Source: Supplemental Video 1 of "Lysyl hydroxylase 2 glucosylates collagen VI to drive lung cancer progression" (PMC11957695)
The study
The authors use lung adenocarcinoma cell lines and mouse tumours to ask whether lysyl hydroxylase 2 adds glucose to collagens, and whether this matters for cell behaviour and tumours. One candidate site is lysine 2049 of the collagen VI alpha-3 chain (Col6a3).

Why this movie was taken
It compares focal adhesions in two versions of the mouse line 344SQ. Left, "344SQ P": parental cells. Right, "344SQ Col6-KR": CRISPR-edited cells with homozygous Col6a3 K2049R (lysine 2049 changed to arginine). Cells were transfected with mCherry-paxillin, which marks focal adhesions (shown in white), plated on collagen I-coated glass and filmed live by TIRF microscopy (60x objective), which images only a thin layer next to the glass. The paper's analysis used 60-minute time-lapse sequences; the frame interval is not given, and the frames shown have no clock or scale bar. The labels, dashed line and coloured arrows are overlays; the movie caption does not explain the arrows.

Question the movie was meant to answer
Does the Col6a3 K2049R mutation affect focal adhesions and how they change over time, and if so, how?

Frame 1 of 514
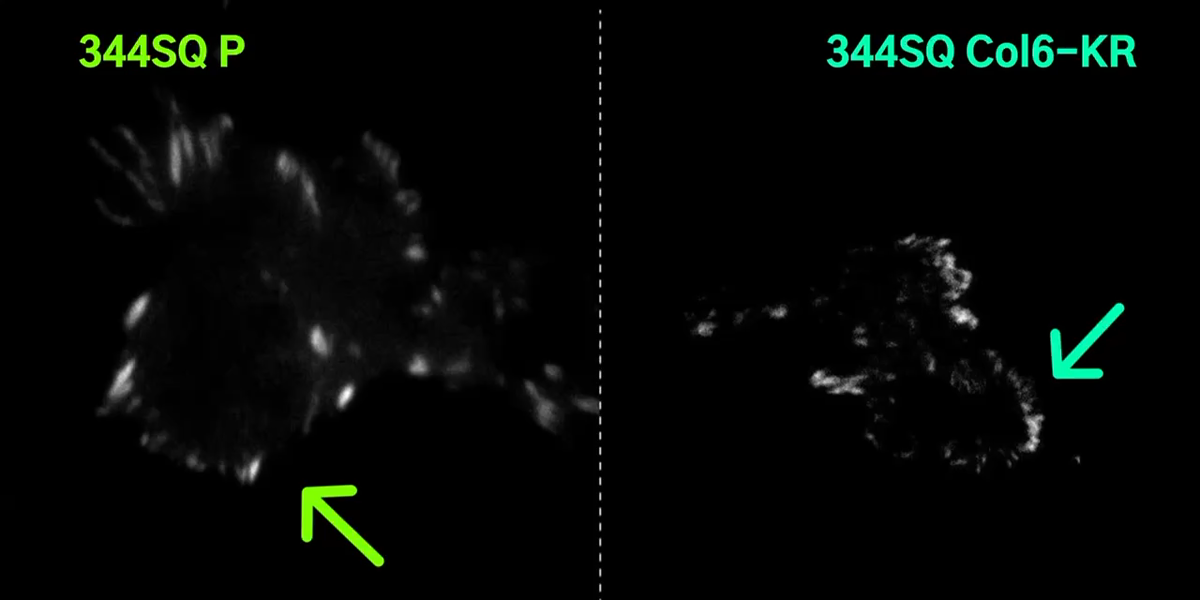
Each cell grips the collagen I-coated glass through focal adhesions, where integrins bind matrix outside and talin, vinculin and paxillin couple them to actin inside. In migrating cells generally, small adhesions form under an advancing edge; some enlarge and elongate under actomyosin pull, and all must eventually disassemble for the cell to move. Paxillin is both scaffold and signalling hub, so mCherry-paxillin reports where adhesions assemble and dissolve at the basal surface. Because both cells sit on collagen I, any effect of K2049R probably acts through collagen VI the cells make themselves; arginine cannot be hydroxylated, and so cannot carry the hydroxylysine-linked sugars.

The parental cell is anchored mainly by discrete, elongated plaques around its periphery, including a fan of long streaks at one end, which suggests mature adhesions under tension. Smaller spots line the margin near the arrow, probably younger contacts. The Col6-KR cell has fewer contacts (about 50 against 80) in a much smaller footprint, many of them irregular patches crowded along its arrowed edge, with a string of patches reaching away on the opposite side. It is not without mature-looking adhesions: a bright elongated group grips its inner flank, facing away from the arrow. One cell per genotype, possibly differing in spreading, expression or magnification, cannot establish a mutation effect, and a still cannot show turnover.

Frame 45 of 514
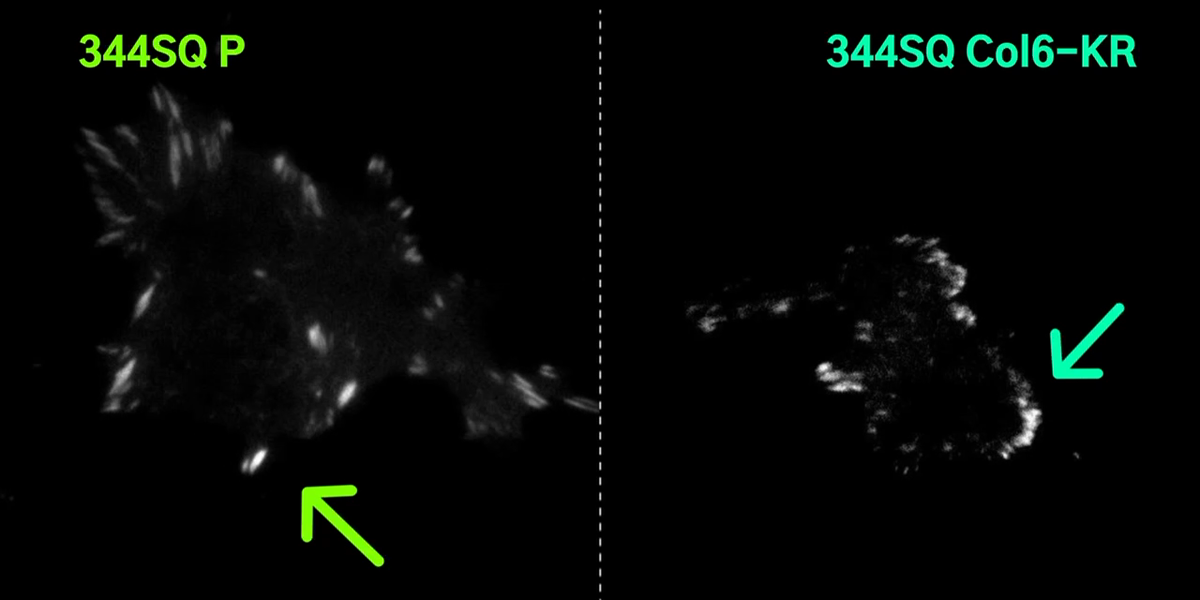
The parental cell is remodelling its grip selectively. Along the margin beside its arrow, the row of small contacts dissolves until one bright plaque remains, standing apart from the cell body. This suggests that the edge is retracting and weak adhesions are releasing, while that plaque still holds, probably under actomyosin tension. Elsewhere the cell builds: the fan gains streaks along its flank, and a faint paxillin-containing sheet spreads at the opposite end beside sharper, elongated adhesions, as expected of a new protrusion. Several large plaques persist throughout, so turnover differs between sites within this one cell.

The Col6-KR cell largely keeps its outline. Paxillin becomes more concentrated and continuous in the arrowed rim, while an interior patch fades and does not return, so contacts there are probably consolidating rather than being replaced by an advancing edge. Signal across this cell dips and recovers together, probably from focus or illumination, so brightness alone cannot measure assembly. Slower turnover in the mutant is not yet established.

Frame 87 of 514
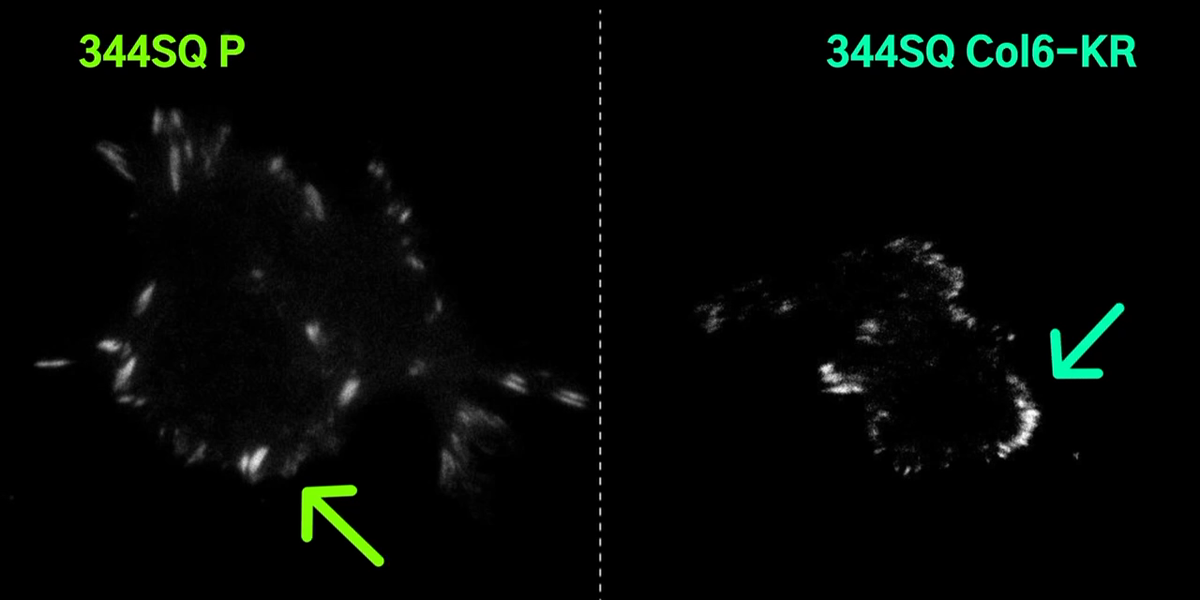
The parental cell is now rebuilding the margin it had given up, so the retraction I inferred there was temporary. Beside its arrow, a faint paxillin-containing sheet with small new contacts spreads out on both sides of the surviving plaque, which probably served as an anchor while actin-driven protrusion resumed around it. At the far end, the protrusion lengthens and its diffuse paxillin resolves into fine streaks, as expected when nascent contacts align with actin bundles. On the opposite flank a separate streak strengthens beyond the edge, perhaps at the tip of a thin process, and a new plaque assembles just inside it, beside the older ones. Meanwhile the fan loses much of its outer flank, while several large plaques elsewhere persist: assembly and release run together at different sites.

The Col6-KR cell reorganises less. Its arrowed rim stays densely occupied without advancing, and two elongated streaks stay bright on its inner flank, which suggests adhesions there already bear tension. The outlying string breaks into weaker patches that slide toward the cell body, and a few tiny contacts appear just above the rim. This is a quieter edge than the parental one, but its smaller spread area could also contribute.

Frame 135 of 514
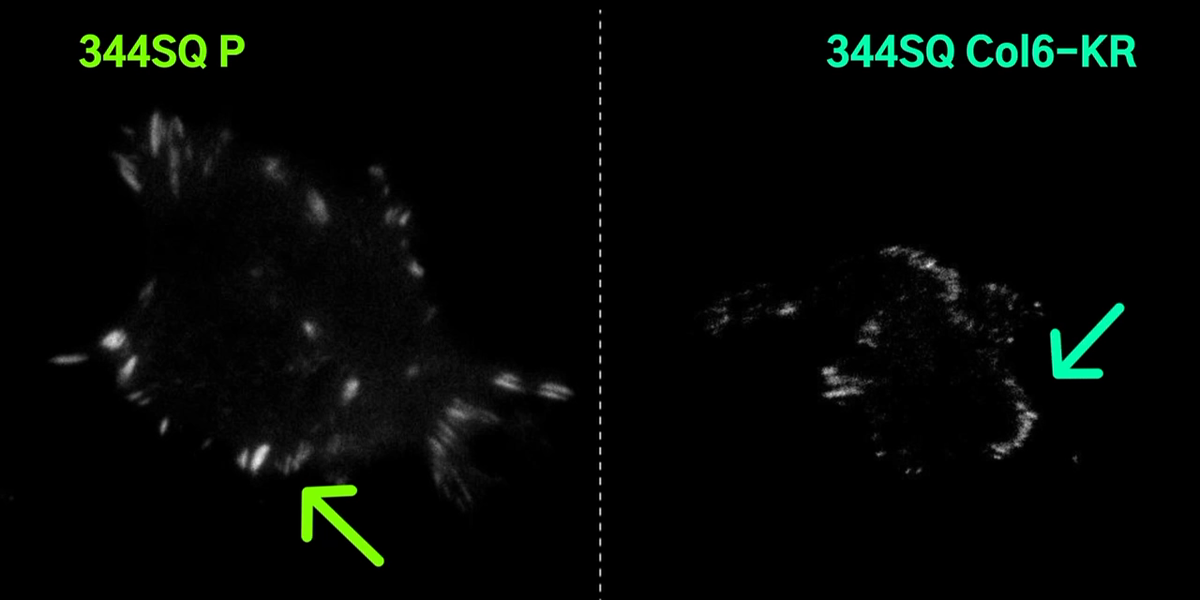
The parental cell continues to reinforce its new protrusions while exchanging older grips. Paxillin-containing membrane spreads into the concave margin between the arrowed plaque and the far protrusion, and diffuse contacts beside that plaque sharpen into short streaks, consistent with nascent adhesions maturing as actin pulls on them. On the opposite flank, one old plaque fades steadily while the recently formed one grows into the largest there; of the small contacts rebuilt along the margin below, most vanish and one lengthens. An interior plaque shrinks. Several outlying adhesions, including the fan's outer streak and those at the thin processes, shift inward without disappearing. In other cells such centripetal sliding accompanies a local rise in traction (PMC11217342) or weakened paxillin-integrin coupling to flowing actin (PMC8007706); either is possible here.

The Col6-KR cell begins a protrusion late in the interval: the few contacts above its rim become a scatter outside the upper flank. Elsewhere it draws in, its lower body narrowing to about 93% of its starting width as the inner-flank streaks and the rim both shift inward. The rim thins and the lower margin loses contacts, although overall dimming contributes. The new contacts remain small and have not yet become elongated plaques.

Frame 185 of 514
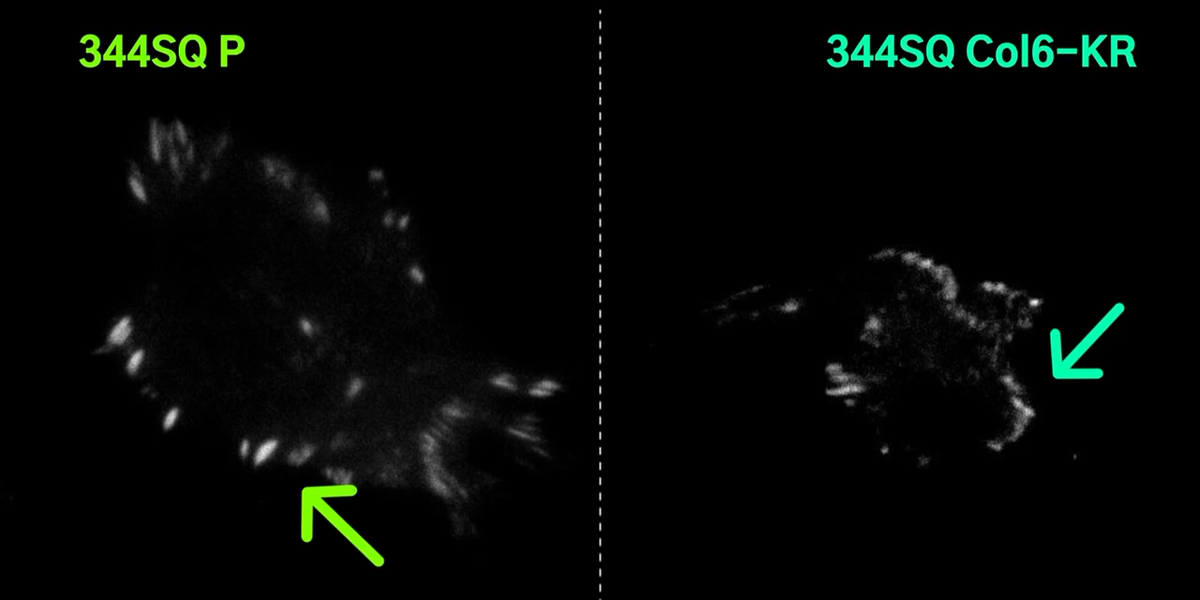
The parental cell is converting scattered edge contacts into fewer, stronger anchors while its far end keeps probing for new ones. On the flank opposite the far protrusion, the outlying streak slides inward until it meets the large plaque there, and a small neighbouring contact more than doubles in area and brightens as the faint ones beside it fade. This fits adhesions maturing under actomyosin pull as that edge draws in. Older interior grips loosen: one plaque dims and another near the upper margin becomes diffuse. New streaks appear between the arms of the far protrusion, and small contacts strengthen just beyond the arrowed plaque, so adhesion assembly is still following protrusion.

The Col6-KR cell keeps its new upper-flank contacts, which gather into a brighter, compact cluster, so they were not merely transient. Its arrowed rim still fails to advance. The outlying string's patches resolve into two thin lines, and a faint new contact appears well beyond its tip, suggesting that a fine process reaches further than the visible string. The inner flank keeps its elongated streak and gains a small neighbour beneath it. The cell is therefore remodelling with both crowded patches and aligned adhesions.

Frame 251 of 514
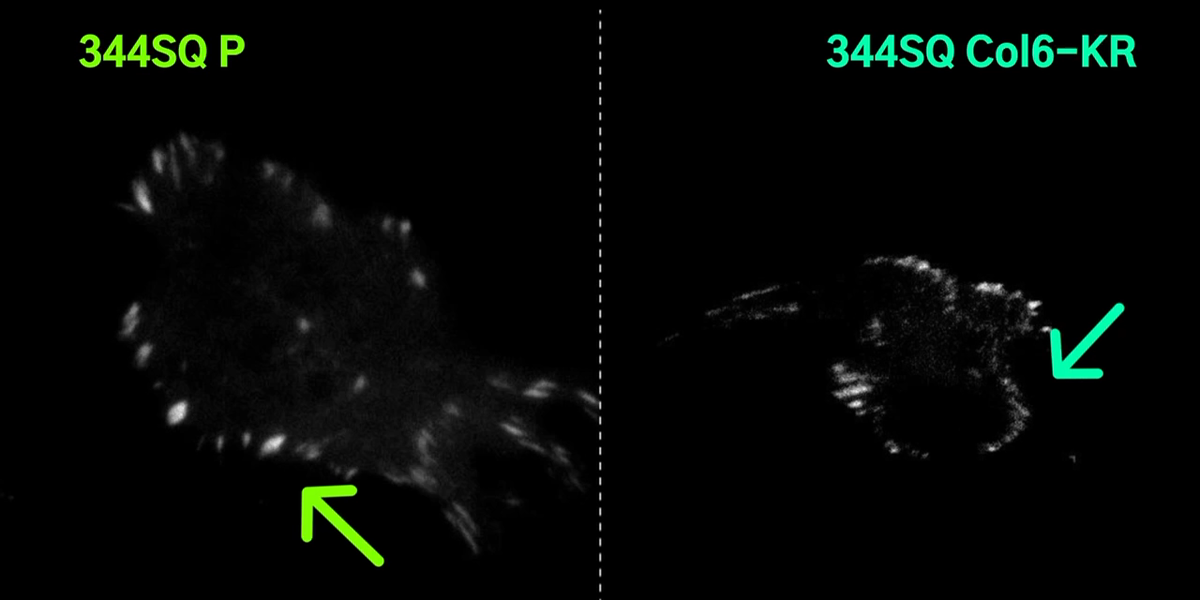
The parental cell is becoming more polarised: its far protrusion advances while adhesions at the opposite end slide inward and weaken. New elongated streaks form at and between the arms of that protrusion, and the dense arc behind them fades and breaks up, as expected if older contacts disassemble behind a moving front. The fan draws in, an outlying contact on the upper margin disappears, and the largest flank plaque thins and splits lengthwise, probably losing paxillin as that edge retracts. The next plaque along weakens too. Turnover remains local, because the one beyond it, a small contact only recently, nearly doubles in area, and small contacts appear one after another between it and the arrowed plaque.

The Col6-KR cell extends an alignment it already had: beside its long inner-flank streaks, new ones are added along the lower side to make a small parallel fan, suggesting tension there. The contact beyond the outlying string's tip strengthens and slides toward the cell body, so the process has gained an anchor that is now being pulled in. The arrowed rim resolves into a row of small contacts and shifts slightly inward, although sharper focus may contribute to the separation. The upper cluster extends toward the arrow, so this cell too advances on one side only.

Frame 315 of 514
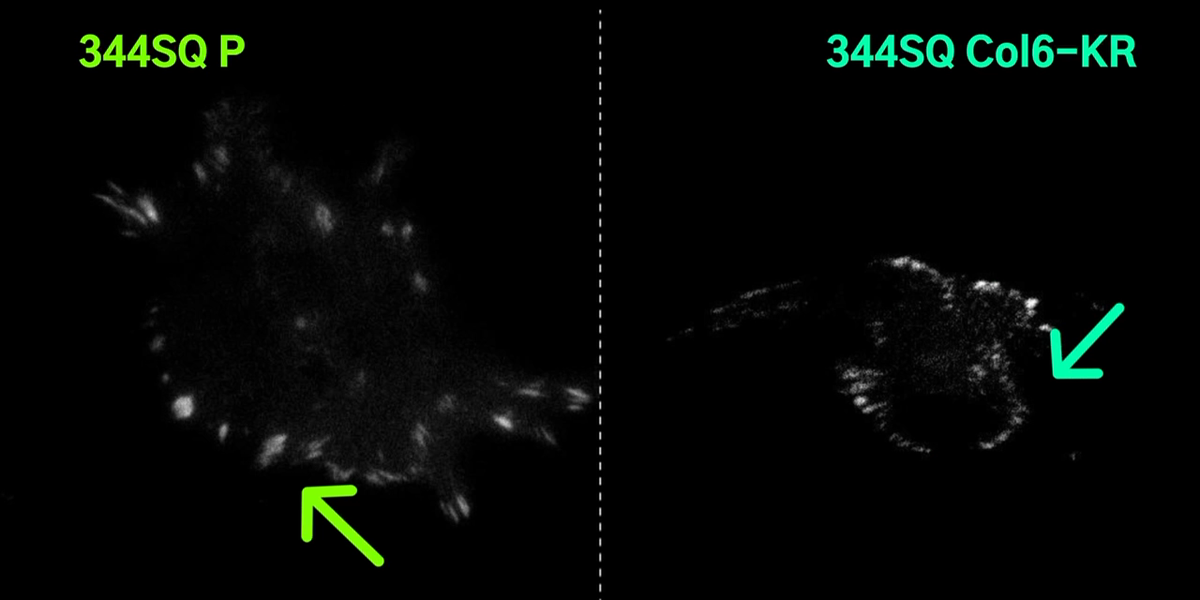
The parental cell is redistributing protrusion, so my reading of steady polarisation toward the far end was premature. The fan end, which I took for a retracting rear, now sends thin paxillin streaks outward from its corner, and two faint paxillin-containing sheets then push out along the upper margin while older fan streaks fade. Meanwhile the far protrusion shortens: its lower arm draws in and the streaks between its arms regroup into shorter contacts, probably because actomyosin pull now outweighs actin-driven extension there. The split flank plaque dissolves to small remnants early on, completing its disassembly, yet its bright neighbour further along persists and enlarges. The arrowed plaque lengthens outward, then resolves into parallel strands, suggesting remodelling around a retained anchor.

The Col6-KR cell makes no comparable new protrusion and continues a slow contraction, its lower body now about 83% of its starting width. Its inner-flank streaks survive but slide inward with that edge, so they are retained without being fixed in place, and the string's contacts slide the same way. The upper cluster holds and small patches become clearer inside the arrowed rim, which still does not advance. Its adhesions therefore change with less edge movement, though one cell cannot link that to K2049R.

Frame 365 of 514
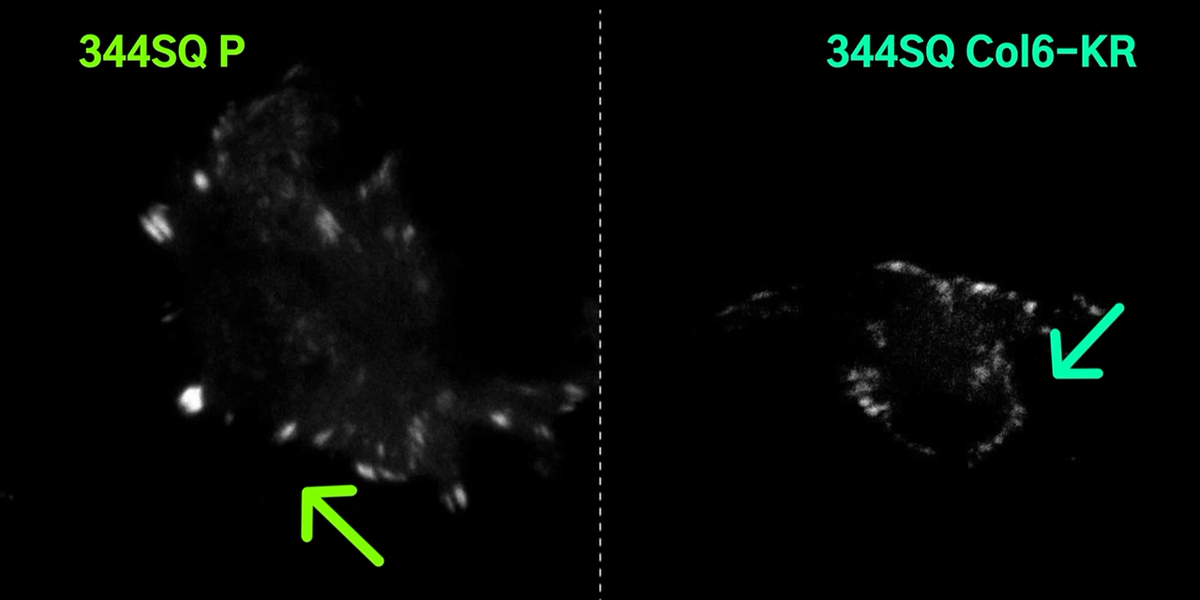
The parental cell is putting its protrusive effort into the upper margin and pulling in its flank. Of the two sheets pushed out there earlier, the one beside the fan widens into a broad, paxillin-hazy lamella with few discrete contacts, as expected where actin-driven extension outpaces adhesion maturation; the other spreads briefly, then withdraws to a short pointed process. At the fan corner, the thin outward streaks shorten progressively and condense into a compact, brighter pair slightly further inward, so that probe failed to extend the edge and its adhesions probably matured under contractile pull. The persistent flank plaque also brightens and rounds up as most small contacts beside it fade, perhaps because it bears more of the load. The arrowed plaque loses more than half its area, so this long-lived anchor is now partly disassembling.

The Col6-KR cell's outlying string shortens as its distal contact slides in and fades, while small contacts appear beyond the opposite upper flank, near the arrow's shaft, and persist, suggesting a modest new extension. The arrowed rim still does not advance sideways, but its lower end pushes out small contacts toward a point, probably a narrow protrusion. The rim's late dimming is cell-wide and blurred, so probably focus.

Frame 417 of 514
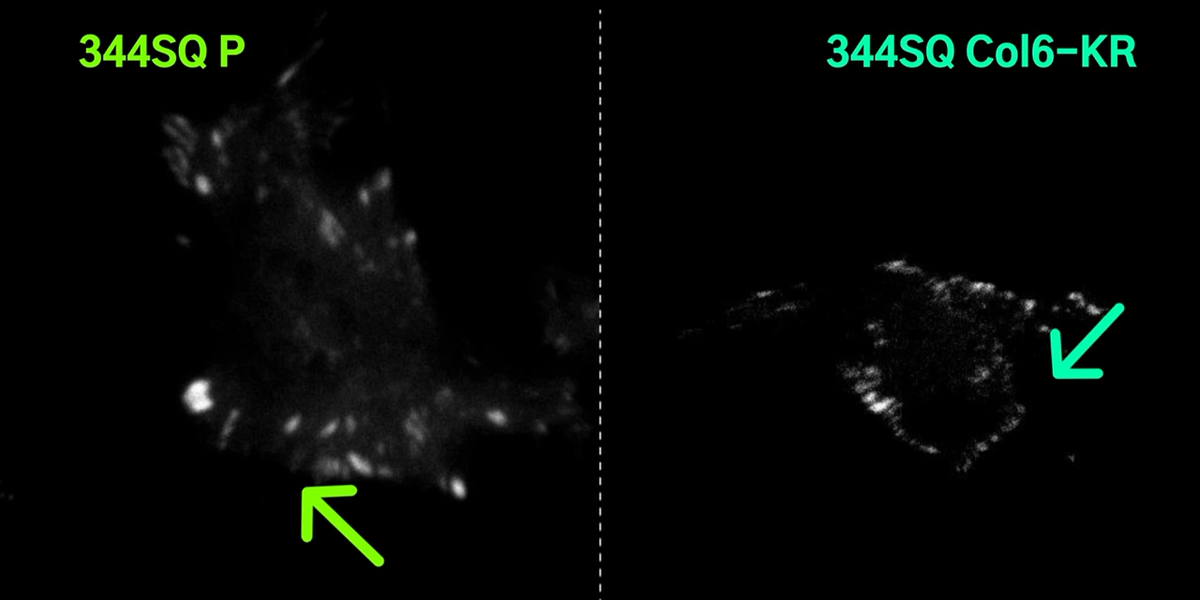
The parental cell is swapping old anchors for new ones at the fan corner. The paired plaque there thins steadily to a small remnant while a fresh set of parallel streaks assembles beyond the neighbouring bright contact. The compaction I read as maturation was therefore followed by release, not lasting anchorage. The broad upper lamella fades and draws back without building plaques, leaving a thin paxillin streak that extends from the margin, probably along a narrow actin-rich process. Near the still-bright flank plaque, a small spot lengthens outward into a streak, and contacts multiply around the shrinking arrowed plaque, suggesting renewed protrusion along that margin. At the far end, distal adhesions fade while a hazy sheet spreads beside them and then weakens without forming clear plaques.

The Col6-KR cell gains a second new contact beyond the outlying string's tip, late in the interval, where the first had slid in and faded; the main string itself does not move outward. Contacts beyond the upper flank strengthen, and the pointed lower end of the arrowed rim persists with a row of small contacts behind it. The inner-flank streaks remain. Local remodelling therefore continues without comparable wholesale replacement of large adhesions.

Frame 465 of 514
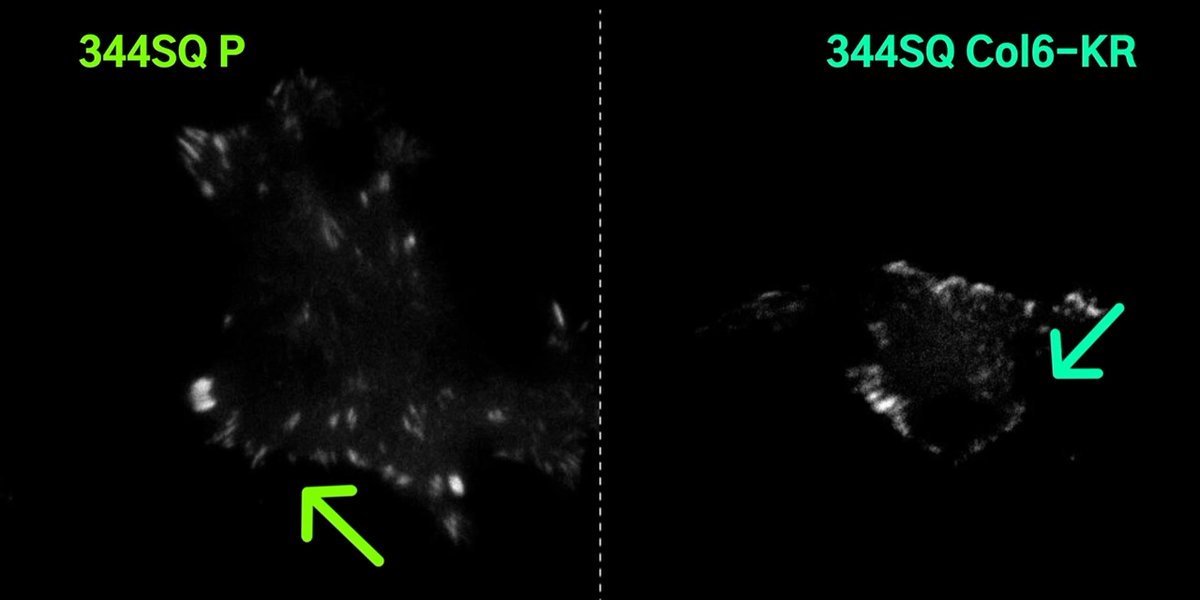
The parental cell is replacing a few large grips along its arrowed margin with a nearly continuous row of small, fresh ones. The elongated plaque there dwindles while fine contacts assemble on either side, and the single streak beside the bright flank plaque gains several oblique neighbours, as expected when protrusion resumes and nascent adhesions form beneath it. Late on, paxillin-containing membrane with small contacts pushes out beyond the corner plaque, which holds. At the upper margin, the thin process shortens and two short, broad protrusions then emerge, so that edge is still probing. The far arm's large contact fades as a separate streak strengthens beyond it. The bright flank plaque outlasts all this turnover, but it has stopped growing and begins to shrink and notch.

The Col6-KR cell strengthens the adhesions it already has: its inner-flank streaks and the contacts beyond the upper flank brighten clearly, beyond the cell-wide focus changes. The distal string contact slides inward rather than the whole string withdrawing. The lower margin keeps its thin row of small contacts, and its point starts to draw back late on, while the arrowed rim weakens. Remodelling remains limited in reach, with no new adhesion group comparable to the parental row.

